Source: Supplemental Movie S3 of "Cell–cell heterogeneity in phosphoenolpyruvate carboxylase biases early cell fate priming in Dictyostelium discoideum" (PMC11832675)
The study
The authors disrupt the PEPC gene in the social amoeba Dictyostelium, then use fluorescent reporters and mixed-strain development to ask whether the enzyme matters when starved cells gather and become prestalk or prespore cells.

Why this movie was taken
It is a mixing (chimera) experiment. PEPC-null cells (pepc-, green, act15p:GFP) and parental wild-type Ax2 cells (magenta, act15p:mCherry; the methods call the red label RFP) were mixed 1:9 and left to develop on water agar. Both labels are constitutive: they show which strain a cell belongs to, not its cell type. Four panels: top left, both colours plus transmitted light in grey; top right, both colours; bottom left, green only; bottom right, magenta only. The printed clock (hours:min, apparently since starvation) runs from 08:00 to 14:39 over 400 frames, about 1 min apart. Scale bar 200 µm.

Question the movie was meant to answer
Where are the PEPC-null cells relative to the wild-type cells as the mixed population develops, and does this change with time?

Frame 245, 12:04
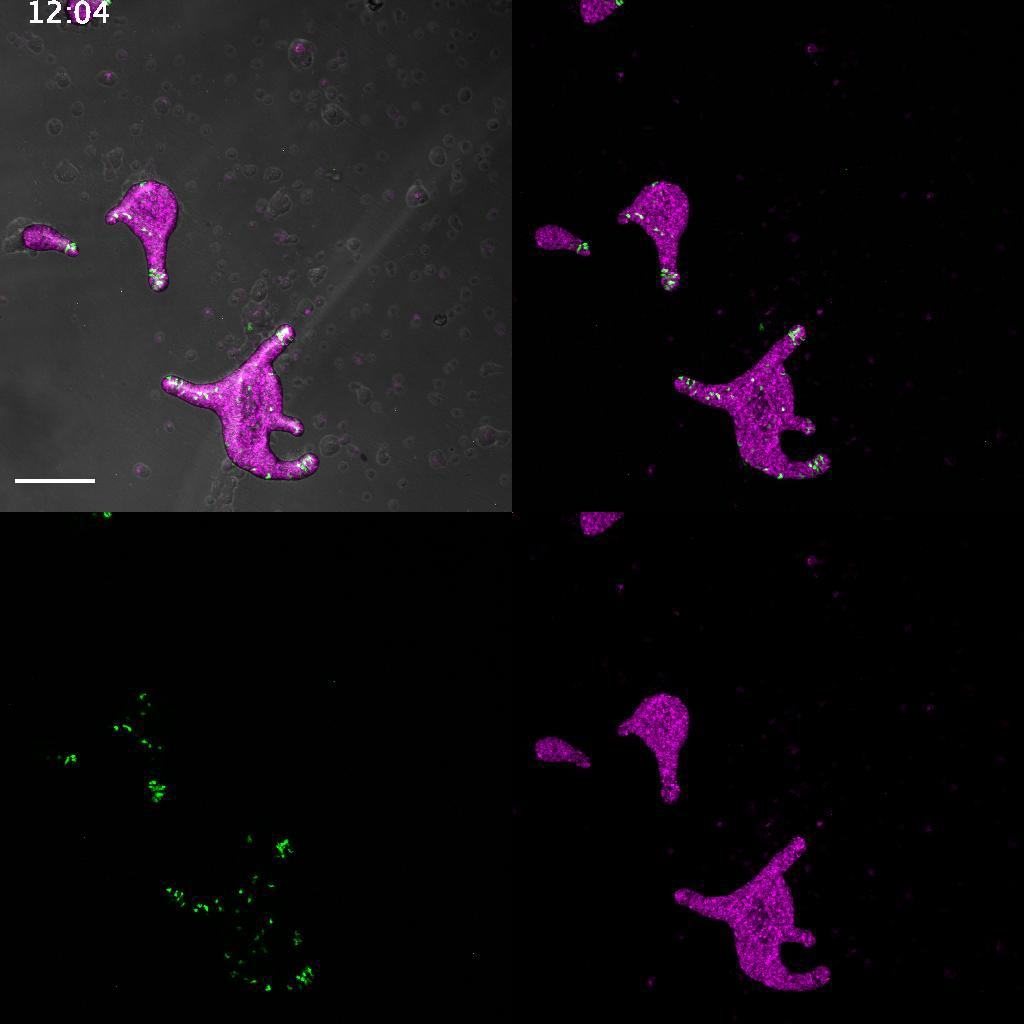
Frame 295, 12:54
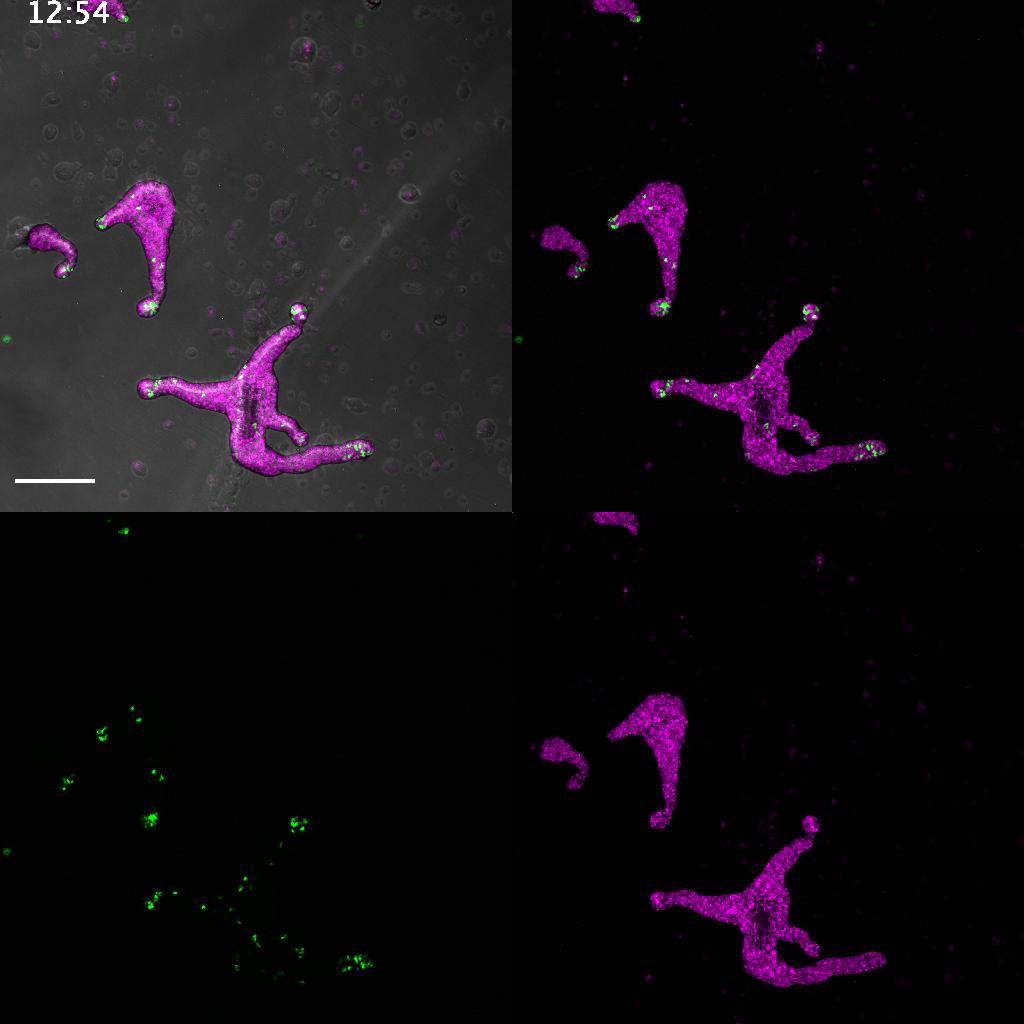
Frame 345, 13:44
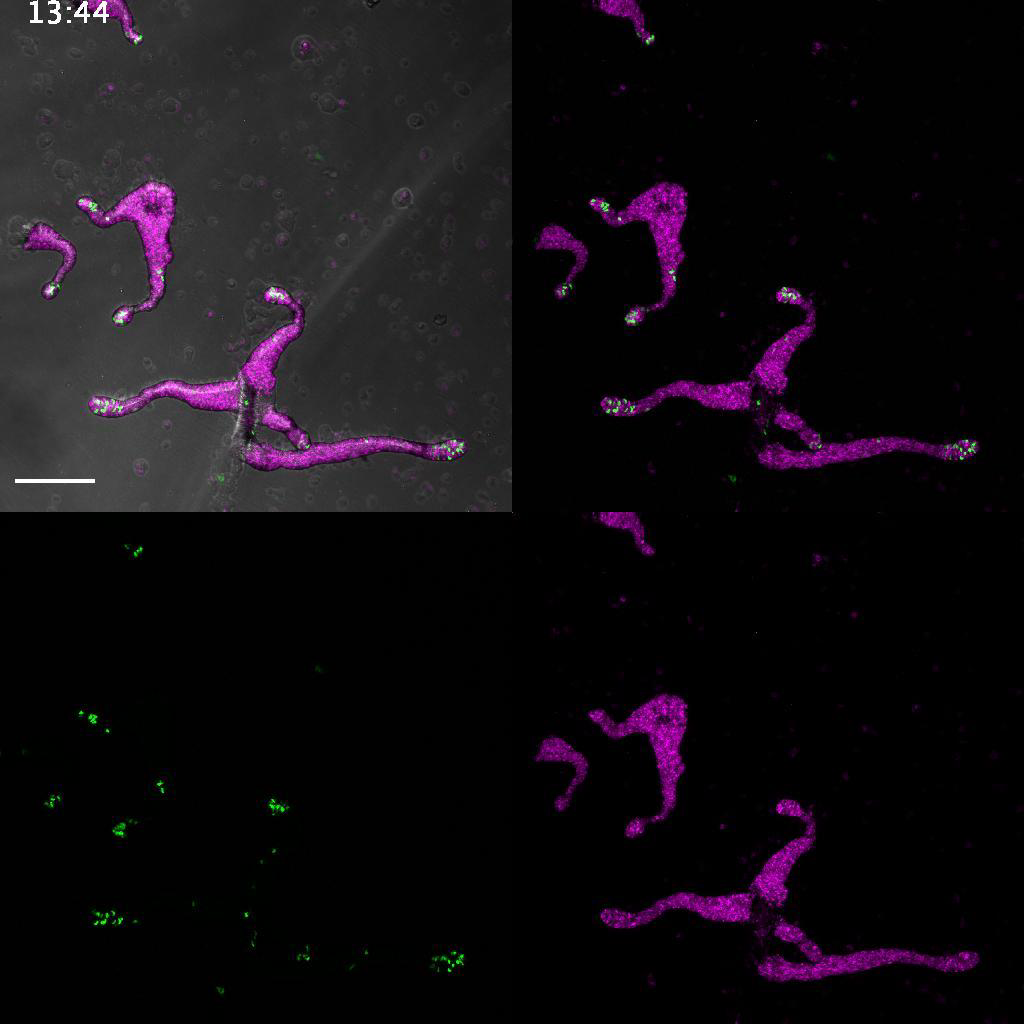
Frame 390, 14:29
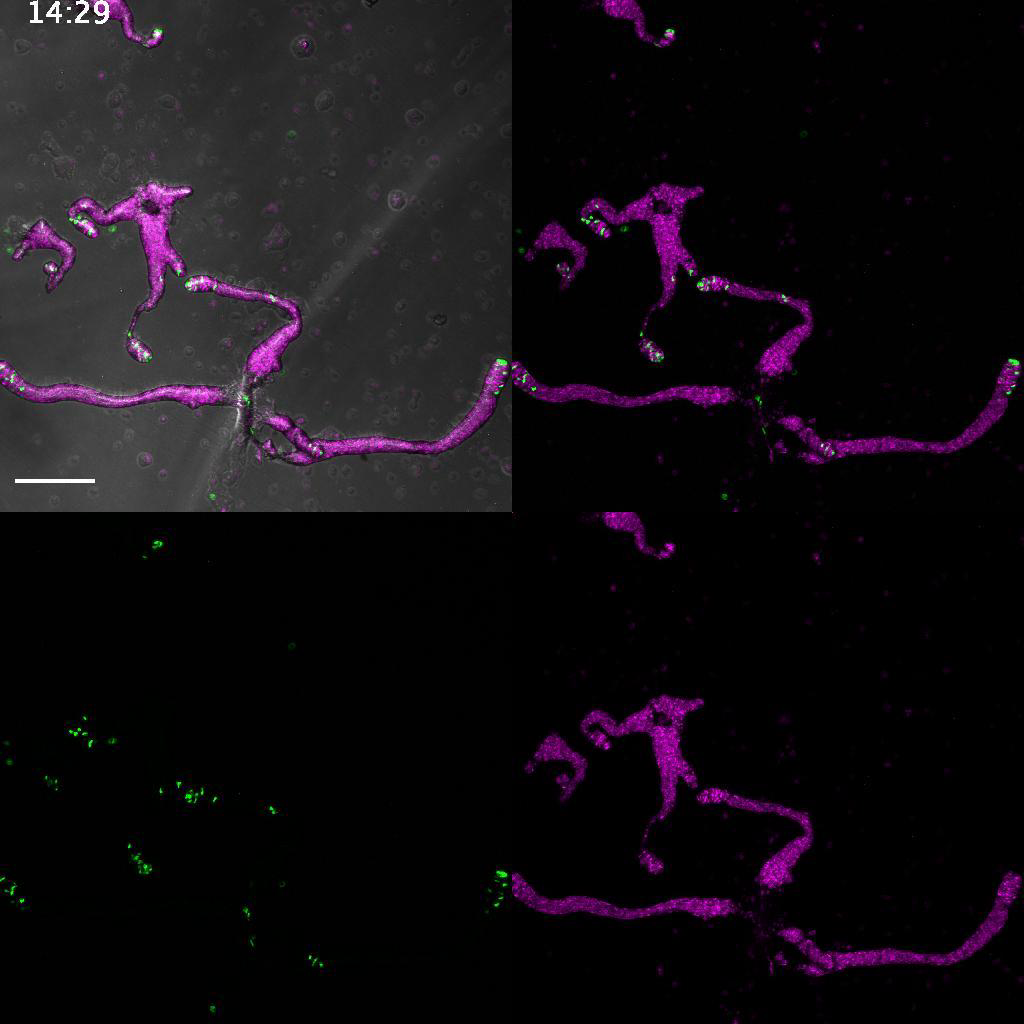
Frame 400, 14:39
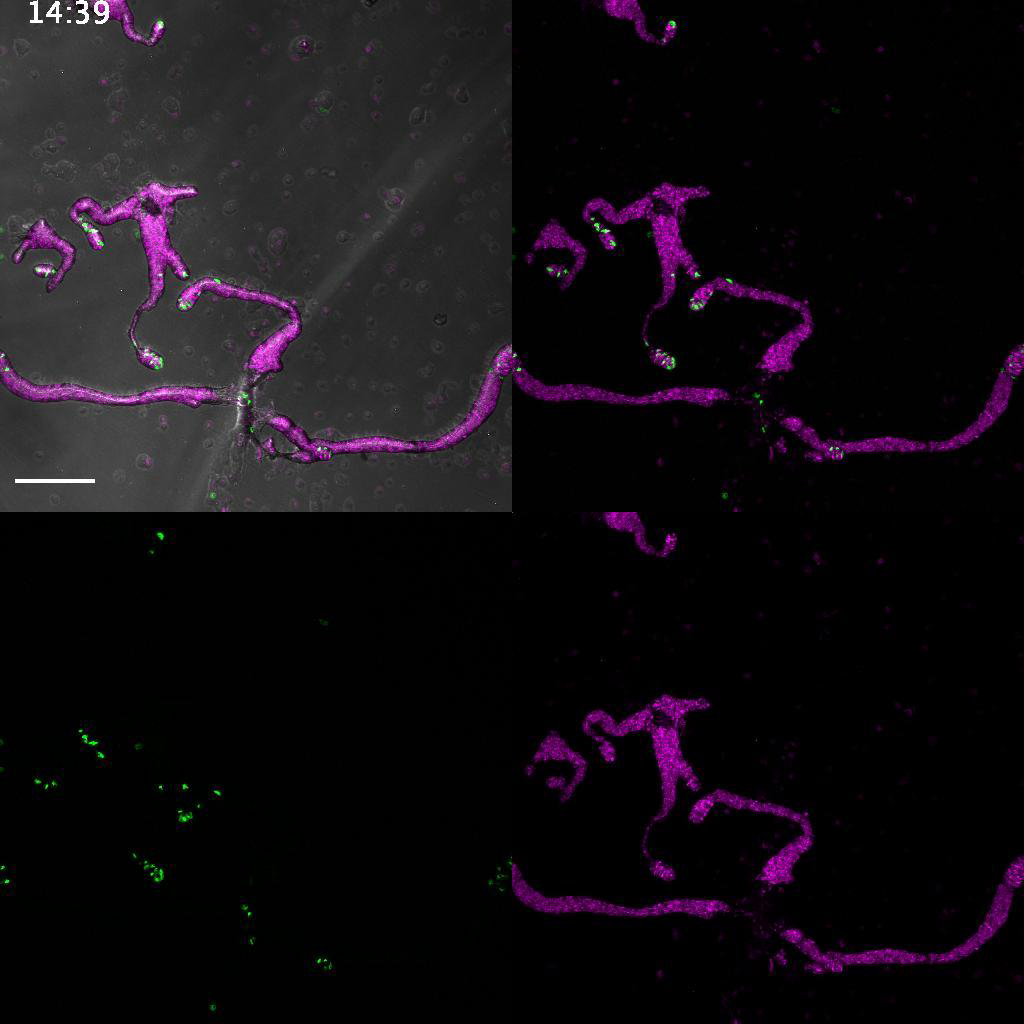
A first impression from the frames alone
Mutants leave the old point and a new finger arises where they went. Seen: from about 14:15 mutants shift from the point to the flank. A rounded bulge is there by 14:25, and by 14:39 it is a finger at a sharp angle holding them, while the old point has only Ax2 cells. Inference: tip-organising activity may have moved, with mutants carrying it or following it. The old tip may also have folded back or lifted. It is a possible case of tip replacement in an intact slug.

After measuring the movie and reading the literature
The slug's own tip folded back over itself
In this one slug, what looked like mutant cells abandoning the tip to start a new one is most likely the same tip, mutants and normal cells together, lifting up, folding back over its own neck and coming out on the other side.

This concerns one event in one slug, filmed without depth, so the shape of the fold is inferred.

PEPC-null cells gather at slug tips in this mixture, as the source paper states. The first reader saw a small slug in which mutants seemed to desert the tip and a new finger arose around them.

The start and end pictures are right. At frame 360 nearly all green signal lies at the lower end; by 400 none does and the green cells are in a finger set sharply off the neck. What lies between does not look like tip replacement. The slug ends in a round head on a thin neck; at frames 360-366 the head is a dark-rimmed ball and at 365 it is dim relative to the neck. From 367 the outlined head lies over its own neck, slides back along it, and from 391 sticks out to the left. A kymograph shows green and magenta head signals going out together, reversing together at about frame 364, and returning about 65 µm in 20 minutes. Had mutants left a standing tip, wild-type tissue would have remained; instead magenta at the old end fell from 1747 to 101. The 'old tip' is the bend.

Two neighbours in the same field serve as checks. One finger folds the same way within the focal plane, its mutants staying in the moving tip and the outer bend emptying of them. Another spot on that slug grows a true new finger with a mutant cell at its end while the older tip stays. A real new tip is thus visible as two ends together, which the small slug never shows. Of 8 tips followed in sampled frames, 2 fold back and 0 lose their mutants while standing.

Evidence that weakens the reading: near the bend there is only about one neck's worth of signal, so the second limb is not measured there. It can be seen apart from the neck only at frames 390-391. A head that pinched off and crept back is therefore a small remaining possibility, about 5%.

Untested: depth, the cause of the turn, and any role of the mutants, as no Ax2/Ax2 movie exists among the files. The other two movies hold single strains and cannot test it.

Figure 6A ends at 12:30, before the event; Figure 5 and the supplement do not cover it. The nearest paper, PMC6345914, uses the same kind of mount and notes that slug movement is three-dimensional. I conclude the new finger is a projection effect of one tip folding back, at about 90%, with little of interest beyond a caution about flat movies.

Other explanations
1. Tip replacement: mutants leave the tip and organise another. About 0.03. For: final appearance. Against: the whole head moves with its Ax2 cells; no frame with both heads; the old end loses tissue.

2. Mutants move inside the neck while the old tip stays. About 0.01. Against: magenta and the outlined head move too.

3. The head pinches off and crawls back over the neck, leaving a stump. About 0.05. For: only about one neck's worth of signal near the bend, and the limb is hard to see after 393. Against: tissue joins head and lower point at 384-391, as a separate limb at 390-391.

4. Drift, splices, bleaching. Below 0.01: frame difference smooth at 1.65-2.08, neck intensity constant.

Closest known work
PMC6345914 (passages read), nearest: same kind of mount (inverted agar over a 50-150 µm paraffin-filled spacer); says multicellular bodies 'could move freely' there, and that 3D scroll movement and tissue thickness make cell tracking hard in normal slugs. It does not describe a fold-back.
PMC11832675 (source, passages and Figs 5-6): mutants in the tip; fold not described.
PMC3488011 (passages read): genuine secondary tips under caffeine, over hours, several at once; here one head throughout and no drug.
PMC6478855, PMC12711200 (abstract openings only): tip as cAMP source/organiser.
That slug tips lift and turn is established knowledge. Left as new: nothing beyond an unreported single example.

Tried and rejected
Fixed-threshold lowest-point tracker failed at frames 350, 362, 366 (dim head dropped) and 372, 374 (neighbour included); replaced by fixed box and kymograph. Magenta near the moving point is confounded. Doubling of magenta near the bend, tested for a second limb, was not found at 16-22 px; higher up the head itself overlaps the bins. Video1's small Ax2 slug rears and overlaps itself but at a later stage, so used only as loose context. Video2 shows a side branch at a slug rear while the front tip persists, a different event. Six literature searches gave no report of this fold.

